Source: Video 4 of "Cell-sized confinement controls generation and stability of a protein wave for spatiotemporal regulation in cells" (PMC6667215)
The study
The authors enclose purified E. coli Min proteins, which help place the bacterial division site, in cell-sized water-in-oil droplets covered with E. coli polar lipid extract. They test how confinement and added macromolecules affect the behaviour of the proteins. There are no living cells.

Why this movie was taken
It is one of a set comparing crowding agents, which imitate the crowded cell interior. Here the droplets contain 100 mg/mL PEG8000, a synthetic polymer; other movies use Ficoll70 or the protein BSA. The standard mixture is 1 µM sfGFP-MinD, 1 µM MinE-mCherry and 2.5 mM ATP. Single panel, fluorescence microscopy: green should be sfGFP-MinD and red MinE-mCherry, so yellow or orange means both overlap (colours inferred from the paper's figures). The bright outline of a droplet is its lipid-covered edge. The printed clock runs from 00:00 to 05:00, probably min:s, with about 31 distinct frames, so roughly 10 s apart. The length of the scale bar is not stated for this movie.

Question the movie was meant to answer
With PEG8000 present, how are MinD and MinE distributed between the droplet edge and interior, and does this change over time?

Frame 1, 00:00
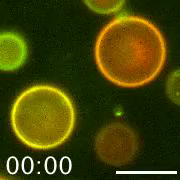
The Min system is a reaction-diffusion oscillator, rebuilt here from purified MinD, MinE and ATP inside lipid-covered droplets. From other work, ATP-bound MinD dimerises and inserts a short amphipathic helix into the membrane. MinE joins it there, triggers ATP hydrolysis and releases both proteins into solution, where MinD must swap ADP for ATP before rebinding. In cells this cycle makes MinD swing from pole to pole, keeping division at the middle. The experiment asks how PEG8000, which takes up volume and can favour protein association and membrane binding, shifts the balance between edge and interior.

At the start, MinD and MinE are together on the membrane of the two large droplets, forming continuous rims brighter than the interior, with no polar cap or gap. Both proteins also remain in solution. The mix differs between droplets: one large droplet is richer in MinE, with a diffuse MinE-rich region inside, while a smaller neighbour has a MinD-dominated rim. This could reflect uneven encapsulation or different phases of a cycle. Another droplet has almost no rim, perhaps because its MinD is mostly in solution or because it is out of focus. One frame cannot separate steady binding from a moment in a pulse or wave.

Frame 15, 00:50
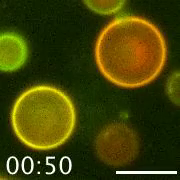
MinD and MinE remain together on the membrane for the whole 50 s, with no sign of a wave, pulse or pole-to-pole switch. In both large droplets the rims stay continuous, and no sector clears or fills. In the evenly mixed droplet, a few short brighter patches carrying both proteins along the upper rim fade, and its rim dims by 2 to 3%. The MinE-rich droplet's rim and the MinD-dominated droplet do not dim, so general bleaching is a poor explanation. Small clusters leaving focus, or slight local release, would fit better. In other reconstituted Min systems a cycle takes roughly tens of seconds to a few minutes, so a slow one is not yet excluded.

A steady rim need not mean frozen proteins: binding and ATP-driven release may balance everywhere at once. Alternatively, MinE, which has its own membrane-binding segment, may be held on the lipid independently of MinD, blunting the delayed feedback that waves need.

Each droplet keeps its own MinD-to-MinE balance, favouring uneven encapsulation over different cycle phases. The MinE-rich interior region also stays put, so it is not a travelling front; it could be a PEG-favoured assembly or out-of-focus signal.

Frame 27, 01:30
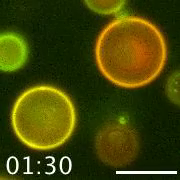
MinD and MinE still hold a steady shared distribution on the membrane. Both large droplets keep continuous rims through 01:30, and no sector empties or fills in turn. Ninety seconds without a cycle makes a fast pulse or wave unlikely, though one lasting several minutes remains possible. Balanced binding and release would look the same as arrested turnover, so the rims cannot show whether ATP is still being used.

The interior of the evenly mixed droplet is less uniform: its upper part is richer in MinD relative to MinE than its lower part, as it already was at the start. At about 01:20 the MinD signal steps up by a few per cent in every droplet at once, rims included, while MinE does not. Oil separates the droplets, so a simultaneous step points to the imaging and not to new binding or segregation; at most a slight extra gain is left at this droplet's centre. The MinE-rich region in the other large droplet stays in place, again arguing against a front.

Small MinD-containing spots at the partly visible droplet shift and change brightness, probably protein-lipid clusters or tiny droplets drifting through focus.

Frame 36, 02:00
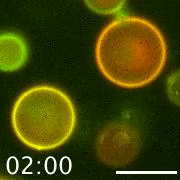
MinD and MinE stay bound together around the membrane of both large droplets, and after two minutes neither rim has shown a pulse, a travelling gap or a polar switch. Binding may be balanced by release everywhere at once, or turnover may have stalled. A small bright spot on the lower rim of the evenly mixed droplet lasts from about 01:40 without spreading, so it is more likely a local protein-lipid cluster than the start of a wave.

The interiors also hold their pattern: the faintly MinD-richer upper middle of that droplet persists, and the MinE-rich region in its neighbour keeps its place. Free protein should mix across a droplet within this time unless PEG slows it strongly, so such lasting unevenness suggests assemblies or out-of-focus membrane signal.

In the dim, nearly rimless droplet, a pale round patch shifts sideways, while the MinD-containing spot beside it moves away and fades. Both probably reflect drifting through focus rather than Min cycling.

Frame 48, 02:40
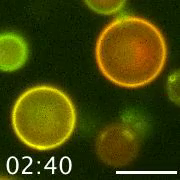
MinD and MinE remain bound together all around both large droplets, with no sector clearing or filling in sequence. At 02:40 this fits a stationary edge-bound state better than a pulse or wave of ordinary period, though the rims still cannot distinguish balanced turnover from stalled turnover. The bright spot on the lower rim of the evenly mixed droplet stays put, as expected of a local cluster. The MinE-rich region in its neighbour also holds its place.

The clearest changes lie elsewhere. A diffuse MinD-dominated haze strengthens beside the dim droplet. Oil should block protein exchange between droplets, so this is probably a small droplet drifting toward focus rather than leaked MinD. Within the dim droplet, the pale patch gives way to short brighter arcs near its upper edge, perhaps moving lipid-bound clusters. The partly visible droplet now shows a small MinD-containing ring, which favours a lipid-bounded vesicle or tiny droplet over a solid protein aggregate.

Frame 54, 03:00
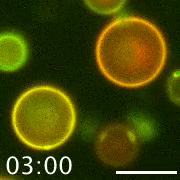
MinD and MinE keep their shared, unbroken coat on the membrane of both large droplets through 03:00, so the edge-bound state still shows no pulse, gap or switch of sides. The bright spot on the lower rim of the evenly mixed droplet has crept slightly along the edge, so it is not strictly fixed; a membrane-attached cluster could drift this way.

In the dim droplet, the arcs resolve into two patches carrying both proteins on opposite flanks, and one becomes more compact and brighter. The MinD-dominated haze outside condenses beside that same patch as both shift along the droplet's side. Their shared movement suggests a small neighbour sliding past, with its light overlapping or bent by the dim droplet, but local membrane binding of Min proteins there remains possible.

In the partly visible droplet, the ring is lost by 02:50 and a brighter elongated MinD spot lies nearer the edge at 03:00, probably the same vesicle moving or tilting through focus.

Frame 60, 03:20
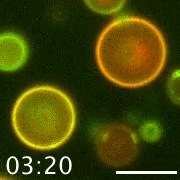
MinD and MinE keep both large droplets evenly coated through 03:20, with no gap, pulse or change of sides, which further supports a stationary edge-bound state. The bright spot on the lower rim of the evenly mixed droplet, somewhat fainter, has slid roughly 10 degrees farther along the edge since 03:00. It stays small and nothing spreads from it, as expected of a membrane-attached cluster wandering on the lipid; a Min wave would recruit MinD ahead of itself and clear it behind.

The MinD-dominated haze beside the dim droplet sharpens into a small round body, slightly brighter around its periphery than at its centre, as it moves away. This confirms a separate small droplet coming into focus, with some MinD probably at its edge and little detectable MinE. Inside the dim droplet, the patch on that side shifts in the same direction and narrows, while the opposite patch shifts along with the fainter haze outside it. This paired movement favours neighbours' light bent through the dim droplet over local Min binding, though it does not prove it.

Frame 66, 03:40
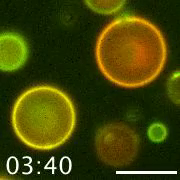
MinD in the small droplet beside the dim one now shows as a sharp, closed membrane rim around a dimmer interior, with little detectable MinE. The rim tightens as the blurred outline shrinks, so the droplet has probably moved into focus rather than recruited new MinD. MinD can bind membrane through ATP without MinE, and a droplet short of MinE would lack the trigger for rapid release; weak MinE signal could also simply be below detection.

As this droplet moves away, the nearby patch in the dim droplet weakens at 03:30 and is almost gone by 03:40. That strengthens the case for a neighbour's light bent through the dim droplet. The opposite patch persists and shifts inward as the haze outside it moves toward and overlaps the dim droplet, again unlike a Min wave.

MinD and MinE still coat both large droplets without a gap or switch, and the MinE-rich interior region stays put.

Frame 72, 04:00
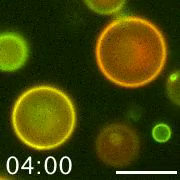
MinD in the small droplet is concentrated in a thin, unbroken layer on the membrane, with no cap or gap at 04:00. The rim sharpens further while the droplet keeps drifting away and its total MinD signal stays almost constant, so better focus explains this and new binding does not. The rim looks slightly more mixed than the interior, but the colour is too coarse on so thin a line to place MinE there.

In the partly visible droplet, the elongated MinD spot becomes compact by 04:00, shifting slightly along the edge. A vesicle or lipid-bound cluster turning or moving through focus would do this, whereas a Min wave should spread along the membrane. The bright cluster on the lower rim of the evenly mixed droplet has now turned and slid back about 25 degrees since 03:40; such a reversal suits a wandering particle better than a propagating front. The pale patch in the dim droplet drifts inward and rounds up, probably an overlapping small droplet out of focus.

Four minutes in, MinD and MinE still coat both large droplets continuously. MinD signal at the centre of the evenly mixed droplet is about 8% higher than at 02:00, while MinE there and MinD in the surrounding interior do not rise. MinD may be collecting there, or MinD-rich membrane above or below may be coming into view.

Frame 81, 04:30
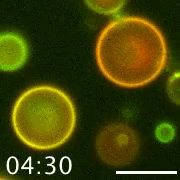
MinD and MinE keep both large droplets coated without a break through 04:30, so this half minute again supports a stationary edge-bound state over a wave or pulse. The MinE-rich interior region stays on the same side of its droplet. On the evenly mixed droplet, the wandering cluster pauses on the lower rim until about 04:20 and has almost faded by 04:30, probably leaving focus or dispersing; the coat around it does not change.

In the small MinD-dominated droplet, the thin rim gradually broadens and blends into a brighter interior. MinD leaving the membrane could do this, but the whole outline blurs and widens as the droplet drifts on and its total MinD signal hardly changes, so it has more likely passed out of focus. Where any MinE sits in it remains unresolved.

The patch carrying both proteins over the dim droplet sharpens into a disc and moves sideways, fitting a small overlapping droplet nearing focus. In the partly visible droplet, the compact MinD spot shifts along the edge and flattens into a short streak, probably a membrane-attached vesicle or cluster turning, since no wave spreads from it.

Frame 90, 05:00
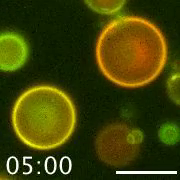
MinD and MinE finish the five minutes as they began, together in an unbroken coat on the membrane of both large droplets. No pulse, gap or switch of sides ever appears. With the same MinD and MinE concentrations in BSA-filled droplets, a travelling wave typically makes 1.5 to 2 turns in five minutes (PMC7842281), so a wave of that pace would have been seen here. PEG8000 is therefore accompanied by a stationary edge-bound state, with some of both proteins still inside. Membrane-held MinE blunting the delayed feedback remains a plausible cause; testing for continuing turnover would need photobleaching recovery. The MinE-rich interior region and the MinD-richer centre of the evenly mixed droplet also persist.

The body over the dim droplet reaches its edge as a small ring carrying both proteins, while a larger overlapping ring emerges past the outline. Min proteins bound to the dim droplet's own membrane should not extend past it, so the outer ring is a separate small droplet. The smaller ring may be a companion, or the same droplet's shrunken image bent through the dim one.

The small MinD-dominated droplet blurs and widens further as it drifts, again fitting defocus rather than MinD release.

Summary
MinD binds the lipid edge with ATP; MinE joins it, triggers hydrolysis and releases both. From other work, delays in this cycle can produce waves, pulses or pole-to-pole switching. Here, with PEG8000, both proteins already coat the membrane of the two large droplets at 00:00, with some of each in the interior. The coats remain continuous through 05:00. The evenly mixed droplet's rim dims by 8 to 9% but the other's by 3% or less, so general bleaching is not the main cause. No sector empties or fills in turn. A small cluster on one rim (about 01:40 to 04:20) drifts along the edge, turns back and fades without starting a wave. One interior keeps a MinE-rich region, while the other gains MinD at its centre. The most obvious changes, from about 02:10, come from small droplets drifting through focus: one shows a sharp MinD rim at 04:00 and blurs by 05:00 with little change in its total MinD signal. Binding and release may balance everywhere, or turnover may have stalled; the movie cannot tell these apart.

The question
With PEG8000, MinD and MinE are enriched together at the edge of both large droplets, with a weaker pool of both inside. This edge-bound distribution is stationary for five minutes: frames at 00:00, 02:00, 03:00, 04:00 and 05:00 all show unbroken rims. The movie answers clearly for these two droplets and partly overall. The smaller droplet at the field's margin keeps a MinD-dominated rim around a more mixed interior, and the dim droplet shows almost no rim, perhaps because of focus. Interior ratios shift slowly, but without a cycle. In BSA-filled droplets waves typically make 1.5 to 2 turns in five minutes (PMC7842281), and the BSA movie of this study shows them clearly, so a wave at that pace would have been seen; a much longer period is not excluded. The study's first movie, whose title names no crowder, and its Ficoll70 movie also show steady rims, so the stationary state may reflect PEG8000 failing to permit waves and need not be caused by it.

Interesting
1. The MinE-rich interior region keeps its place from 00:00 to 05:00. Freely diffusing MinE should spread, so it may mark a PEG-favoured assembly or out-of-focus membrane. Confidence is high that it persists, low on cause. Optical sectioning and local photobleaching would test this.

2. MinD signal at the evenly mixed droplet's centre rises by about 9% from 02:00 to 05:00, while MinE there stays nearly level and MinD elsewhere in the droplet does not rise. Faster mCherry bleaching cannot explain a gain in MinD; slow accumulation, or MinD-rich membrane above or below coming into view, could. An earlier step in MinD at about 01:20 affects all droplets and is probably from imaging. Confidence is high for the later change, low for segregation. Optical sectioning and single-protein controls would help.

3. Droplets differ in MinD-to-MinE balance at the rim: two smaller ones are MinD-dominated, but the small rings at 05:00 carry both. Uneven encapsulation or surface-to-volume effects on binding could contribute. Confidence is high for variation, low for a size effect. Measuring total protein and rim ratio across many droplets of different sizes would separate these.

